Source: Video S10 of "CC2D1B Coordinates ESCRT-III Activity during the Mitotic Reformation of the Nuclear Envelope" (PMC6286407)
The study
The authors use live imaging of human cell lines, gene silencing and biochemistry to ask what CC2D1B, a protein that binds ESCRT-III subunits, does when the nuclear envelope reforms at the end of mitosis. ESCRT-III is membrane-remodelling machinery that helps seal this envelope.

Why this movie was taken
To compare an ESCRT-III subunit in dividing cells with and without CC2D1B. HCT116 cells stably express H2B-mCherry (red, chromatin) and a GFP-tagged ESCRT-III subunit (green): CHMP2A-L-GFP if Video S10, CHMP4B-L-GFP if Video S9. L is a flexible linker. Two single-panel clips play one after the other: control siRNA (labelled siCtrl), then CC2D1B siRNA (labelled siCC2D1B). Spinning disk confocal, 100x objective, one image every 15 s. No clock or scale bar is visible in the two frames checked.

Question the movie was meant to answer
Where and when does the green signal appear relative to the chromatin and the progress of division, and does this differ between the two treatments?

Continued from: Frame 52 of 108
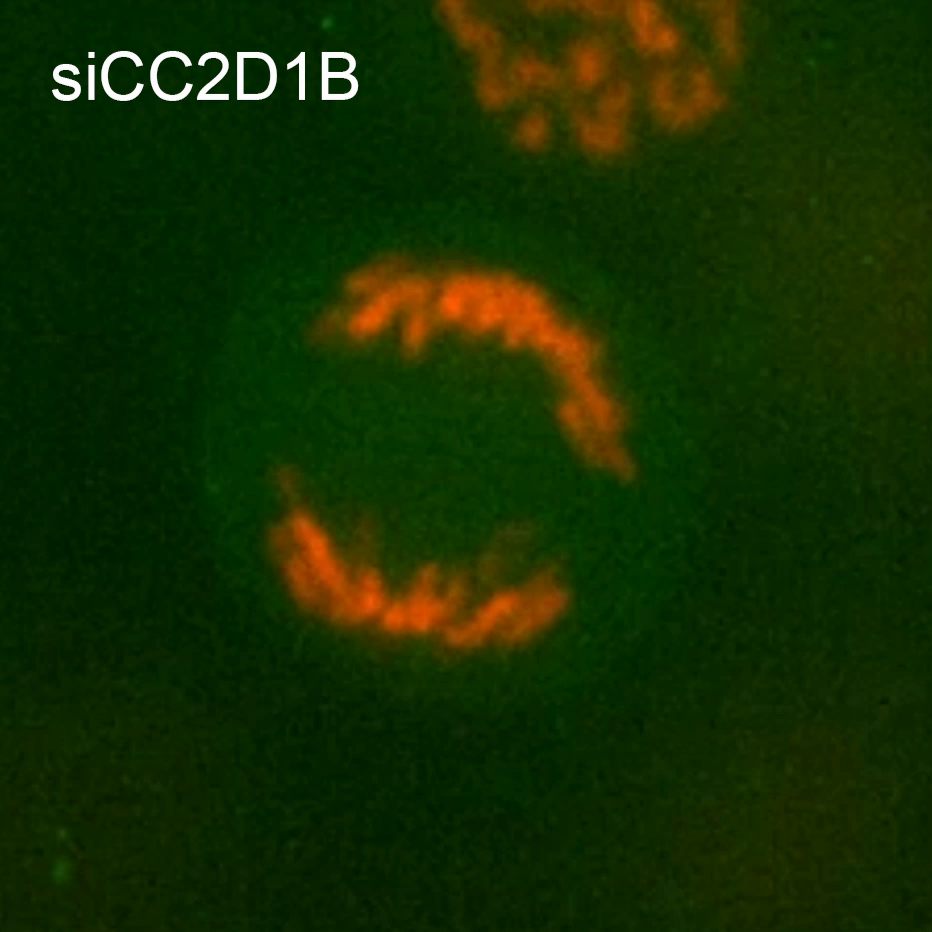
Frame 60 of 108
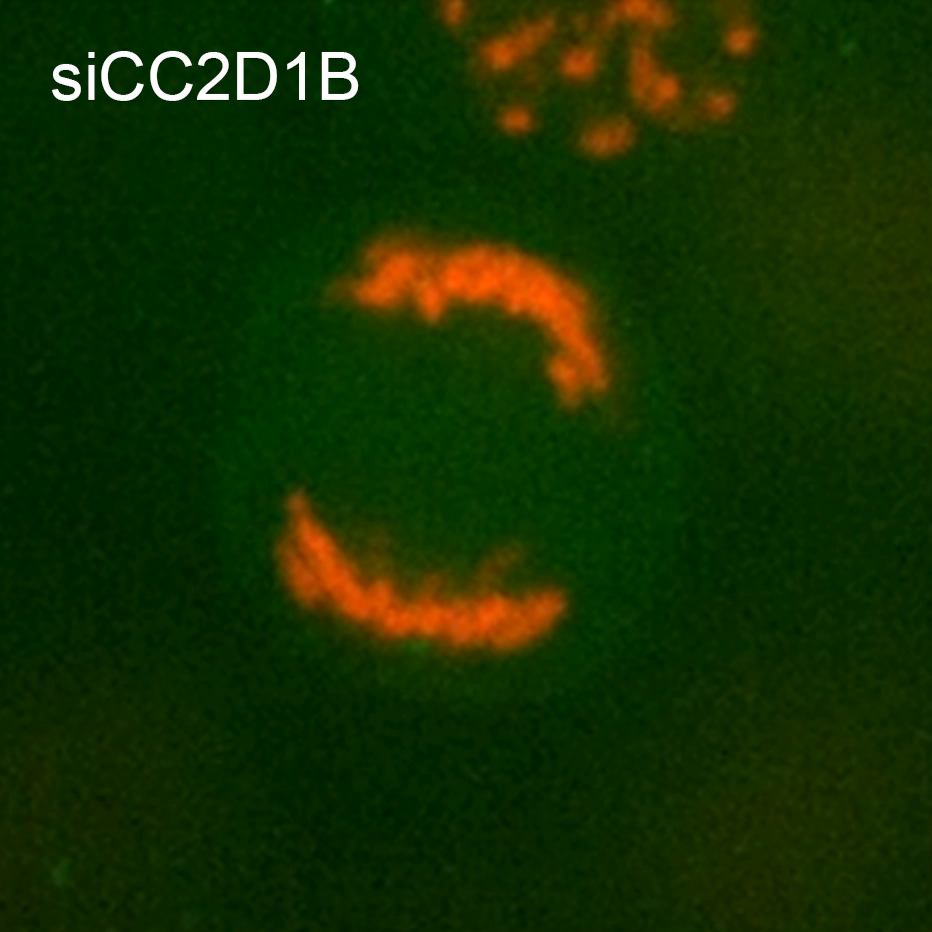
The CC2D1B-depleted cell continues anaphase, drawing its trailing arms in and packing each sister set into a smoother band. Over these 120 seconds the sets separate by roughly another tenth, and the upper set's long trailing limb pulls in progressively. In the lower set, the gaps between chromosomes largely fill. Spindle elongation and chromosome clustering, probably BAF-assisted as suggested for the control, would explain this, so neither step looks blocked, although the control gained the same separation in 90 seconds. The cell narrows slightly across its equator but has no clear furrow, placing it near the control's early clustering stage.

The ESCRT-III subunit remains mostly diffuse. One faint spot has sat just off the lower set's poleward face for about the last minute. It could be a first polymer or a vesicle near the spindle pole; a single dim spot does not show premature assembly.

The neighbouring cell's chromosomes now appear as more compact, separate bodies, consistent with continuing early mitosis, though a change in its focal plane could contribute.

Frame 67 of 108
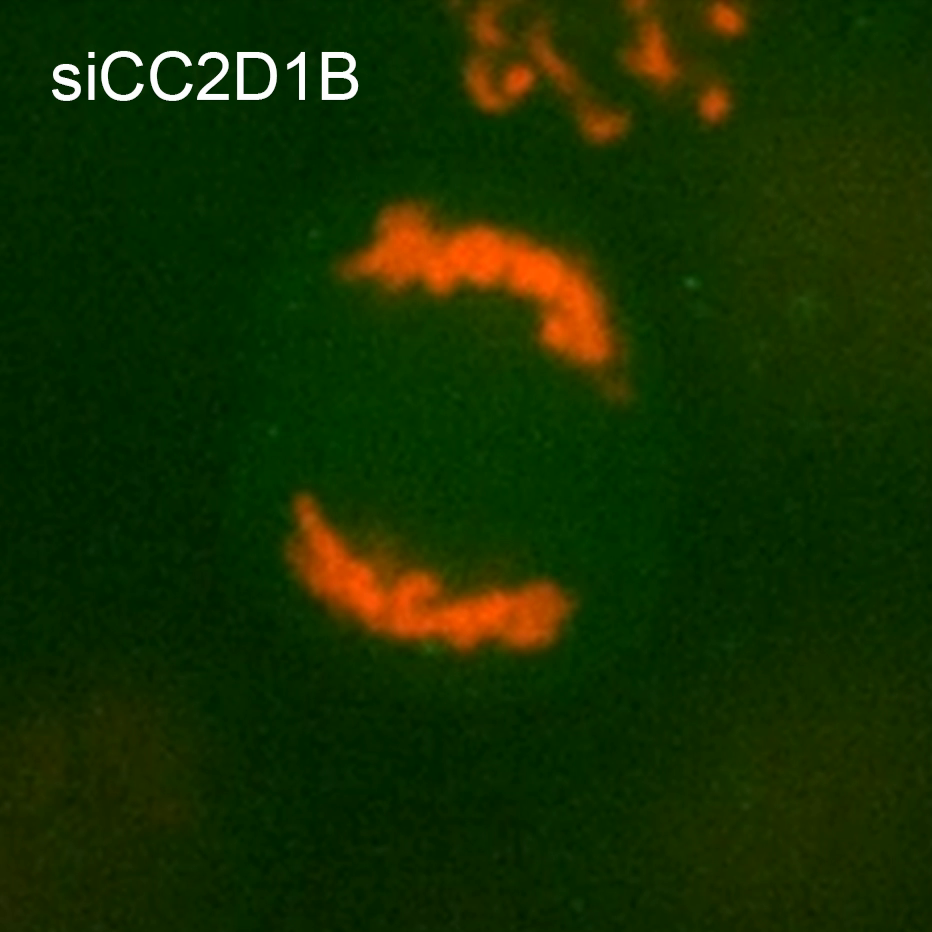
The CC2D1B-depleted cell is still finishing anaphase, and its one possible early ESCRT-III site stays at the lower chromatin set. The faint focus of the tagged subunit keeps its place at that set's poleward face through these 105 seconds and brightens only slightly. It remains weak and solitary, while both chromatin sets otherwise carry no foci. It could be a first polymer at a membrane hole or a vesicle held near the spindle pole; brightening and spread along the chromatin would favour recruitment.

The equator has narrowed by about an eighth since the clip began, with flattening flanks but no indentation. The control's first chromatin foci appeared when its neck was already about half closed, so a real site here would be early relative to cytokinesis, but one dim spot cannot establish that.

The sets separate by only several percent more, mainly as the upper one moves poleward, so anaphase B is probably slowing. The upper set's trailing limb shortens and thickens, consistent with continued chromosome clustering. The neighbour's chromosomes now look more elongated and curled, probably through rearrangement in early mitosis or a changed focal plane.

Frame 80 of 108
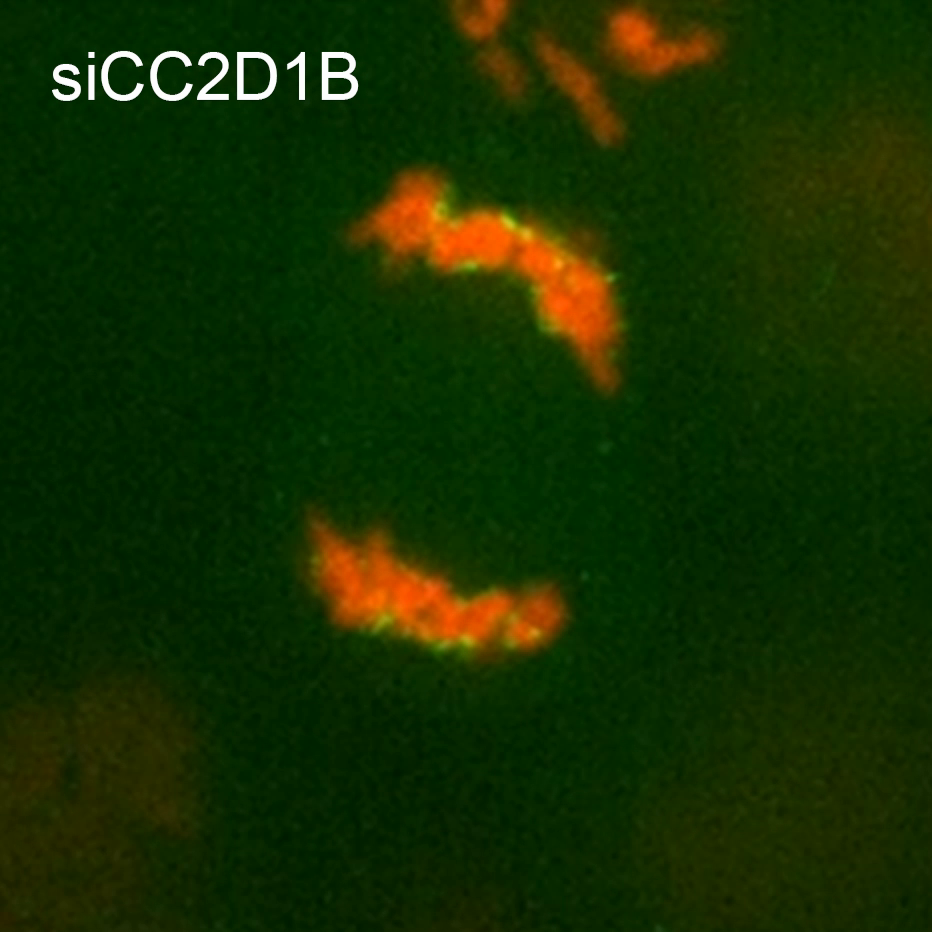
The CC2D1B-depleted cell now assembles ESCRT-III on both chromatin sets. The early solitary focus first fades to background about 45 seconds into this interval. New foci then appear on outer limbs of both sets within about 30 seconds of each other, multiply and brighten mainly along the poleward faces, and reach full strength in the last minute. The wave comes up afresh and includes sites near the old spot, so whether that spot was recruitment or a passing vesicle stays open.

The foci extend from the centre onto the outer limbs, including both sides of the upper set's long limb. About a quarter of their signal lies there, more than in the control at full assembly, though it is already shifting centrally. If CC2D1B normally restrains polymerisation, subunits may be assembling at membrane sites that are not spindle-filled holes.

The sets still separate by several percent, and the equator has narrowed by only about a quarter, with flattened flanks and no indentation. The control's neck was about 70% closed when its foci reached half strength, so here ESCRT-III assembles well before the furrow. Yet time since clip start is almost the same in both cells, so a late furrow is as good an explanation as early assembly. CC2D1B is evidently not required for recruitment itself, assuming depletion worked.

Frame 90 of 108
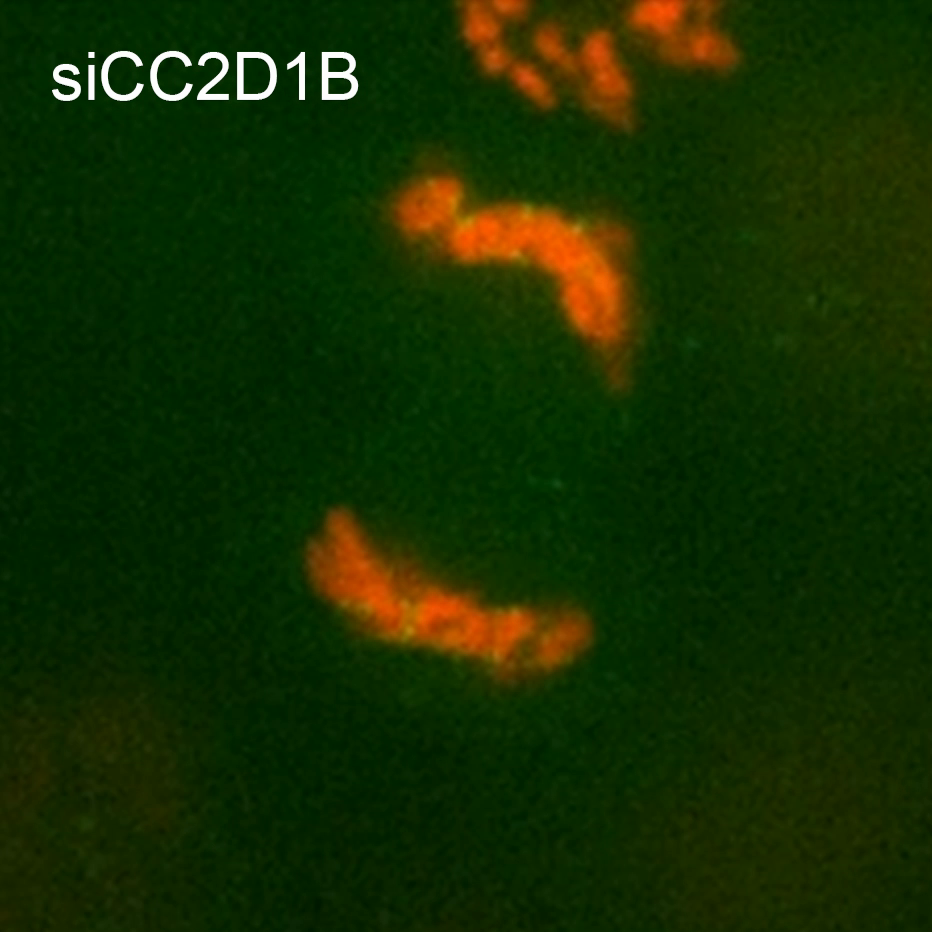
The CC2D1B-depleted cell now furrows while it is already taking ESCRT-III off its chromatin. Over these 150 seconds the flattened flanks indent, one deeper than the other, and the neck shrinks to about half the cell's starting width, as actomyosin contraction would produce. At the same time more than half of the foci signal is lost from both sets. The weak remainder lies mainly along the central stretches, including the upper set's cleft.

The order of events is reversed relative to the control, which furrowed first, assembled ESCRT-III as its neck closed, and cleared it after the daughters had parted. This centre-last removal resembles the control, so the broader initial pattern resolves toward a similar end. VPS4 is probably disassembling polymers, which suggests that depletion does not freeze them in place. Bleaching may contribute, but the diffuse pool persists.

Both sets move slightly farther poleward, so anaphase B is still running as foci fade. They lose ragged projections while the upper set's end lobe rounds up. Their long bands remain less compact than the control's chromatin during clearance, but they were longer from the start of the clip. Fading foci do not prove that the envelope is sealed: polymers assembled at the wrong time or place could disassemble leaving holes open.

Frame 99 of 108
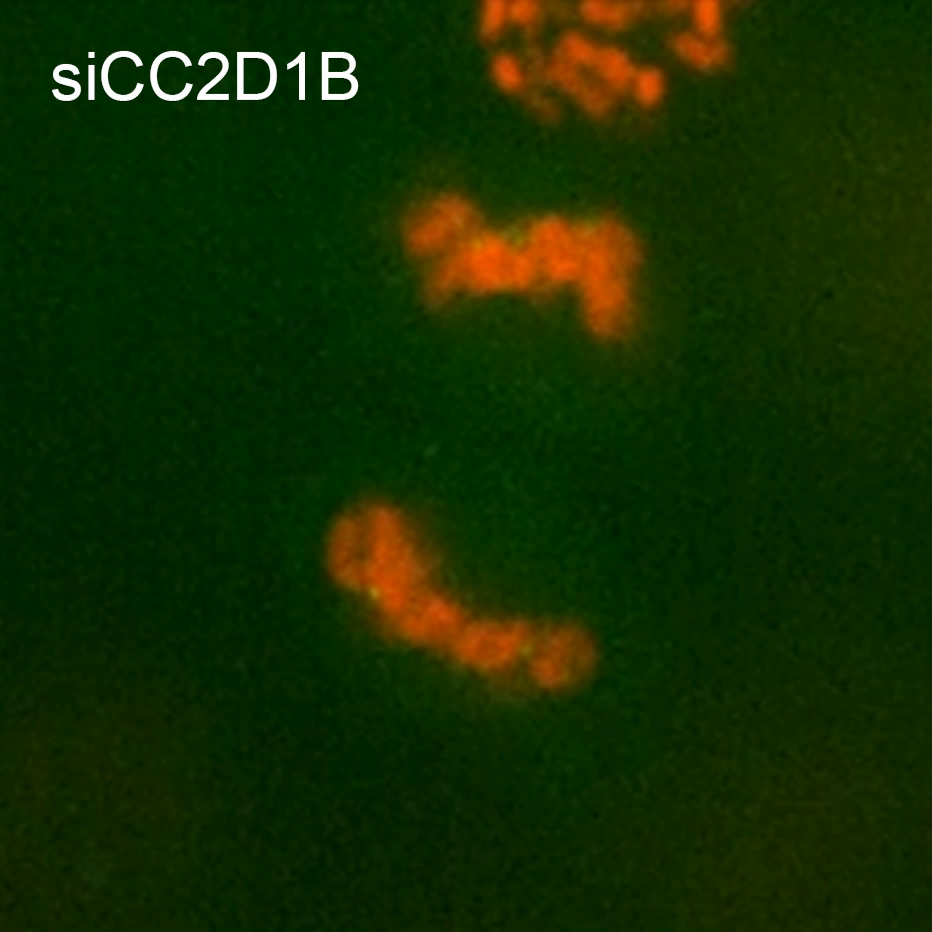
The CC2D1B-depleted cell has now cleared most ESCRT-III from its chromatin as its furrow nears completion. Over these 135 seconds the neck shrinks to roughly a third of the starting width, while the foci dwindle to a few faint remnants, in the upper set's poleward cleft and at the junctions between lobes of the lower set. The cleft focus stays bright for about 90 seconds, then flickers and weakens, so local assembly or slow turnover may continue while the overall population declines. Removal is nearly complete about as long after clip start as in the control, whose daughters had by then been separate for minutes. ESCRT-III thus leaves on schedule in clock time but before this cell has divided.

The chromatin sets reach their greatest separation early in this interval and then draw back together by a few percent, mainly as the upper one settles toward the midzone. The upper set shortens as its trailing limb retracts. The lower set keeps its length while its ends round into lobes, one with a dimmer interior. This probably reflects continued chromosome clustering and early nuclear reshaping, though tilting may contribute. Lobes persist in the control too, so they do not demonstrate defective sealing.

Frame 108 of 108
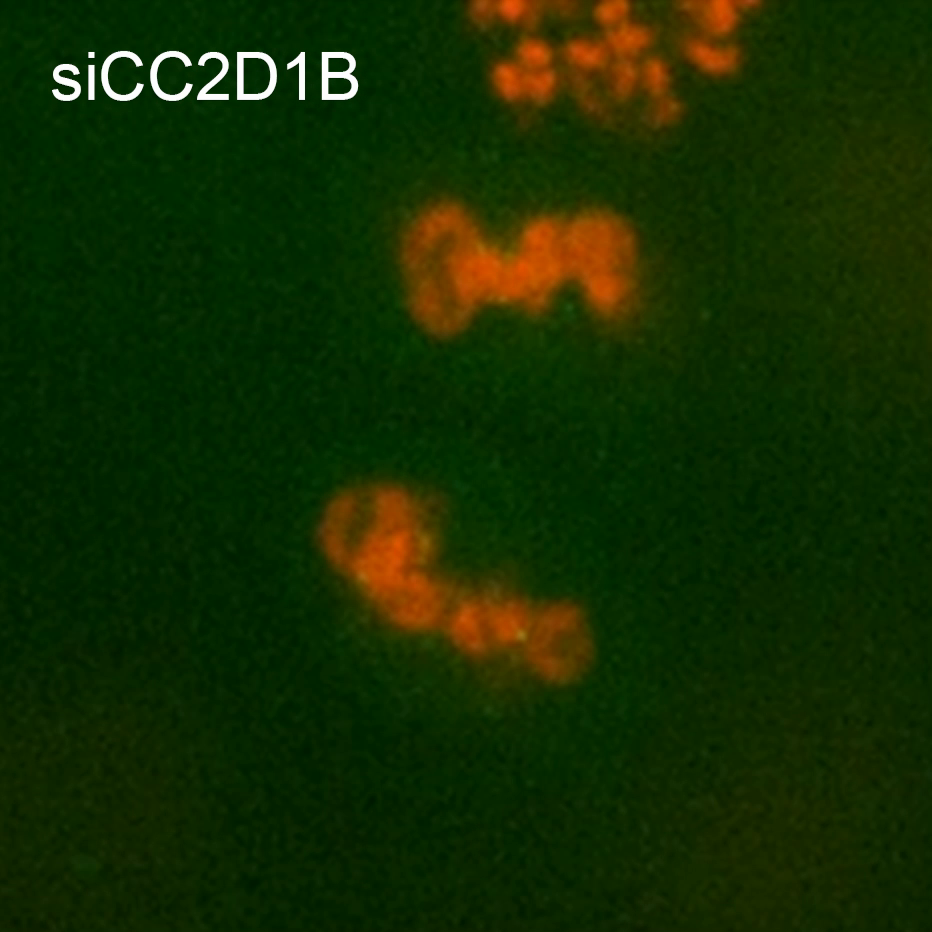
The CC2D1B-depleted cell completes its furrow in this plane and begins reshaping its chromatin towards interphase nuclei while a few ESCRT-III sites linger. Over these 135 seconds the daughters part, and one end lobe of each set swells and rounds around a dimmer interior, probably through early decondensation and nuclear import, although tilting could expose a hollow fold. Both sets remain lobed, and they draw several percent closer, mostly as the lower one settles towards the midzone.

Weak foci persist in the upper set's poleward cleft. A steadier one sits at a lobe junction in the lower set for at least two minutes, to the end of the clip, and another appears on the midzone-facing side of the lower set's swelling lobe for about 90 seconds. Some holes may therefore still be under repair. These remnants lie later after clip start than the control clip reaches, so whether depletion prolongs retention is unresolved. Short-lived cytoplasmic puncta are probably endosomes.

Overall, this depleted cell assembles ESCRT-III more broadly and before its furrow indents, then largely removes it before the furrow closes. One cell per treatment cannot establish the cause, and sealing is unmeasured.

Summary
As human cells rebuild the nuclear envelope, ESCRT-III moves from the cytosol to chromatin. In other work it constricts membrane holes there before VPS4 disassembles it. In the control cell, the tagged subunit (probably CHMP4B) stays diffuse while the furrow starts to indent (about 2:15). First foci appear at about 4:15, when the neck is half closed. They reach half strength at about 5:30 and concentrate at the central regions of both chromatin sets by 6:45, after the daughters part in this plane (about 6:00). ESCRT-III then retreats to clefts and gaps and is almost gone by 12:30.

In the CC2D1B-depleted cell, timed from its own clip start, one weak spot sits beside chromatin from about 1:00 to 4:15 and fades. The real wave begins at about 4:30–4:45 and reaches half strength by about 5:45. By 7:00 foci line poleward faces and extend onto the outer limbs while the sets still move apart and the equator has only narrowed. The furrow indents from about 8:00, when foci are already thinning, is half closed at about 9:15 and closes near 12:30. Most foci have gone by 11:45, leaving weak remnants at 14:00 as lobes swell. Depletion therefore does not prevent recruitment or most removal, but ESCRT-III here runs ahead of cytokinesis.

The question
The movie answers this in part. In the control, ESCRT-III gathers on central chromatin as the neck closes (frames 18–33) and leaves by frames 47–51. After CC2D1B depletion, it assembles before the furrow indents and before separation ends (frames 71–80), and mostly clears before the furrow closes (frames 90–99). This reversed order is clear. It holds in two companion movies of the study, one of CHMP7 and one of the other subunit, where depleted cells also carry foci at a shallow furrow. However, rise and fall of the foci after clip start are nearly the same in this pair of cells, and the depleted cell's chromosome separation and furrowing run late. Early assembly and delayed division therefore cannot be separated here. Foci also spread more widely along the depleted cell's chromatin, but this difference is moderate and fades as assembly proceeds. One cell per treatment, one plane and no membrane or import marker leave cause and sealing unresolved.

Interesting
1. ESCRT-III keeps almost the same schedule in both cells, while the depleted cell's furrow reaches half closure about five minutes later. "Premature" recruitment measured from the furrow could thus partly reflect a slow furrow. Slow furrows also appear in the depleted cells of the two companion movies, though in the other-subunit movie foci come earlier after clip start too. Confidence is high for the mismatch and low for its cause. Timing many cells from anaphase onset as well as from furrowing, with siRNA-resistant CC2D1B rescue, would test it.

2. The depleted cell's end lobes swell around dimmer interiors while weak ESCRT-III foci remain elsewhere (frames 99–108). Local import may begin before all holes close, or a fold may have tilted into view. Confidence is low to moderate. Imaging an NLS reporter, a lamin marker and full z-stacks would test this.

3. The control's sister sets recruit out of step: the upper set reaches half strength about 30–45 seconds before the lower (frames 18–28), whereas the depleted cell's sets rise almost together. Each set may trigger recruitment locally, perhaps as its own membrane or microtubules mature, although focal-plane differences could explain the lag. Confidence is moderate for the lag and low for the cause. Volumetric imaging of ESCRT-III with LEM2 and microtubules would test it.

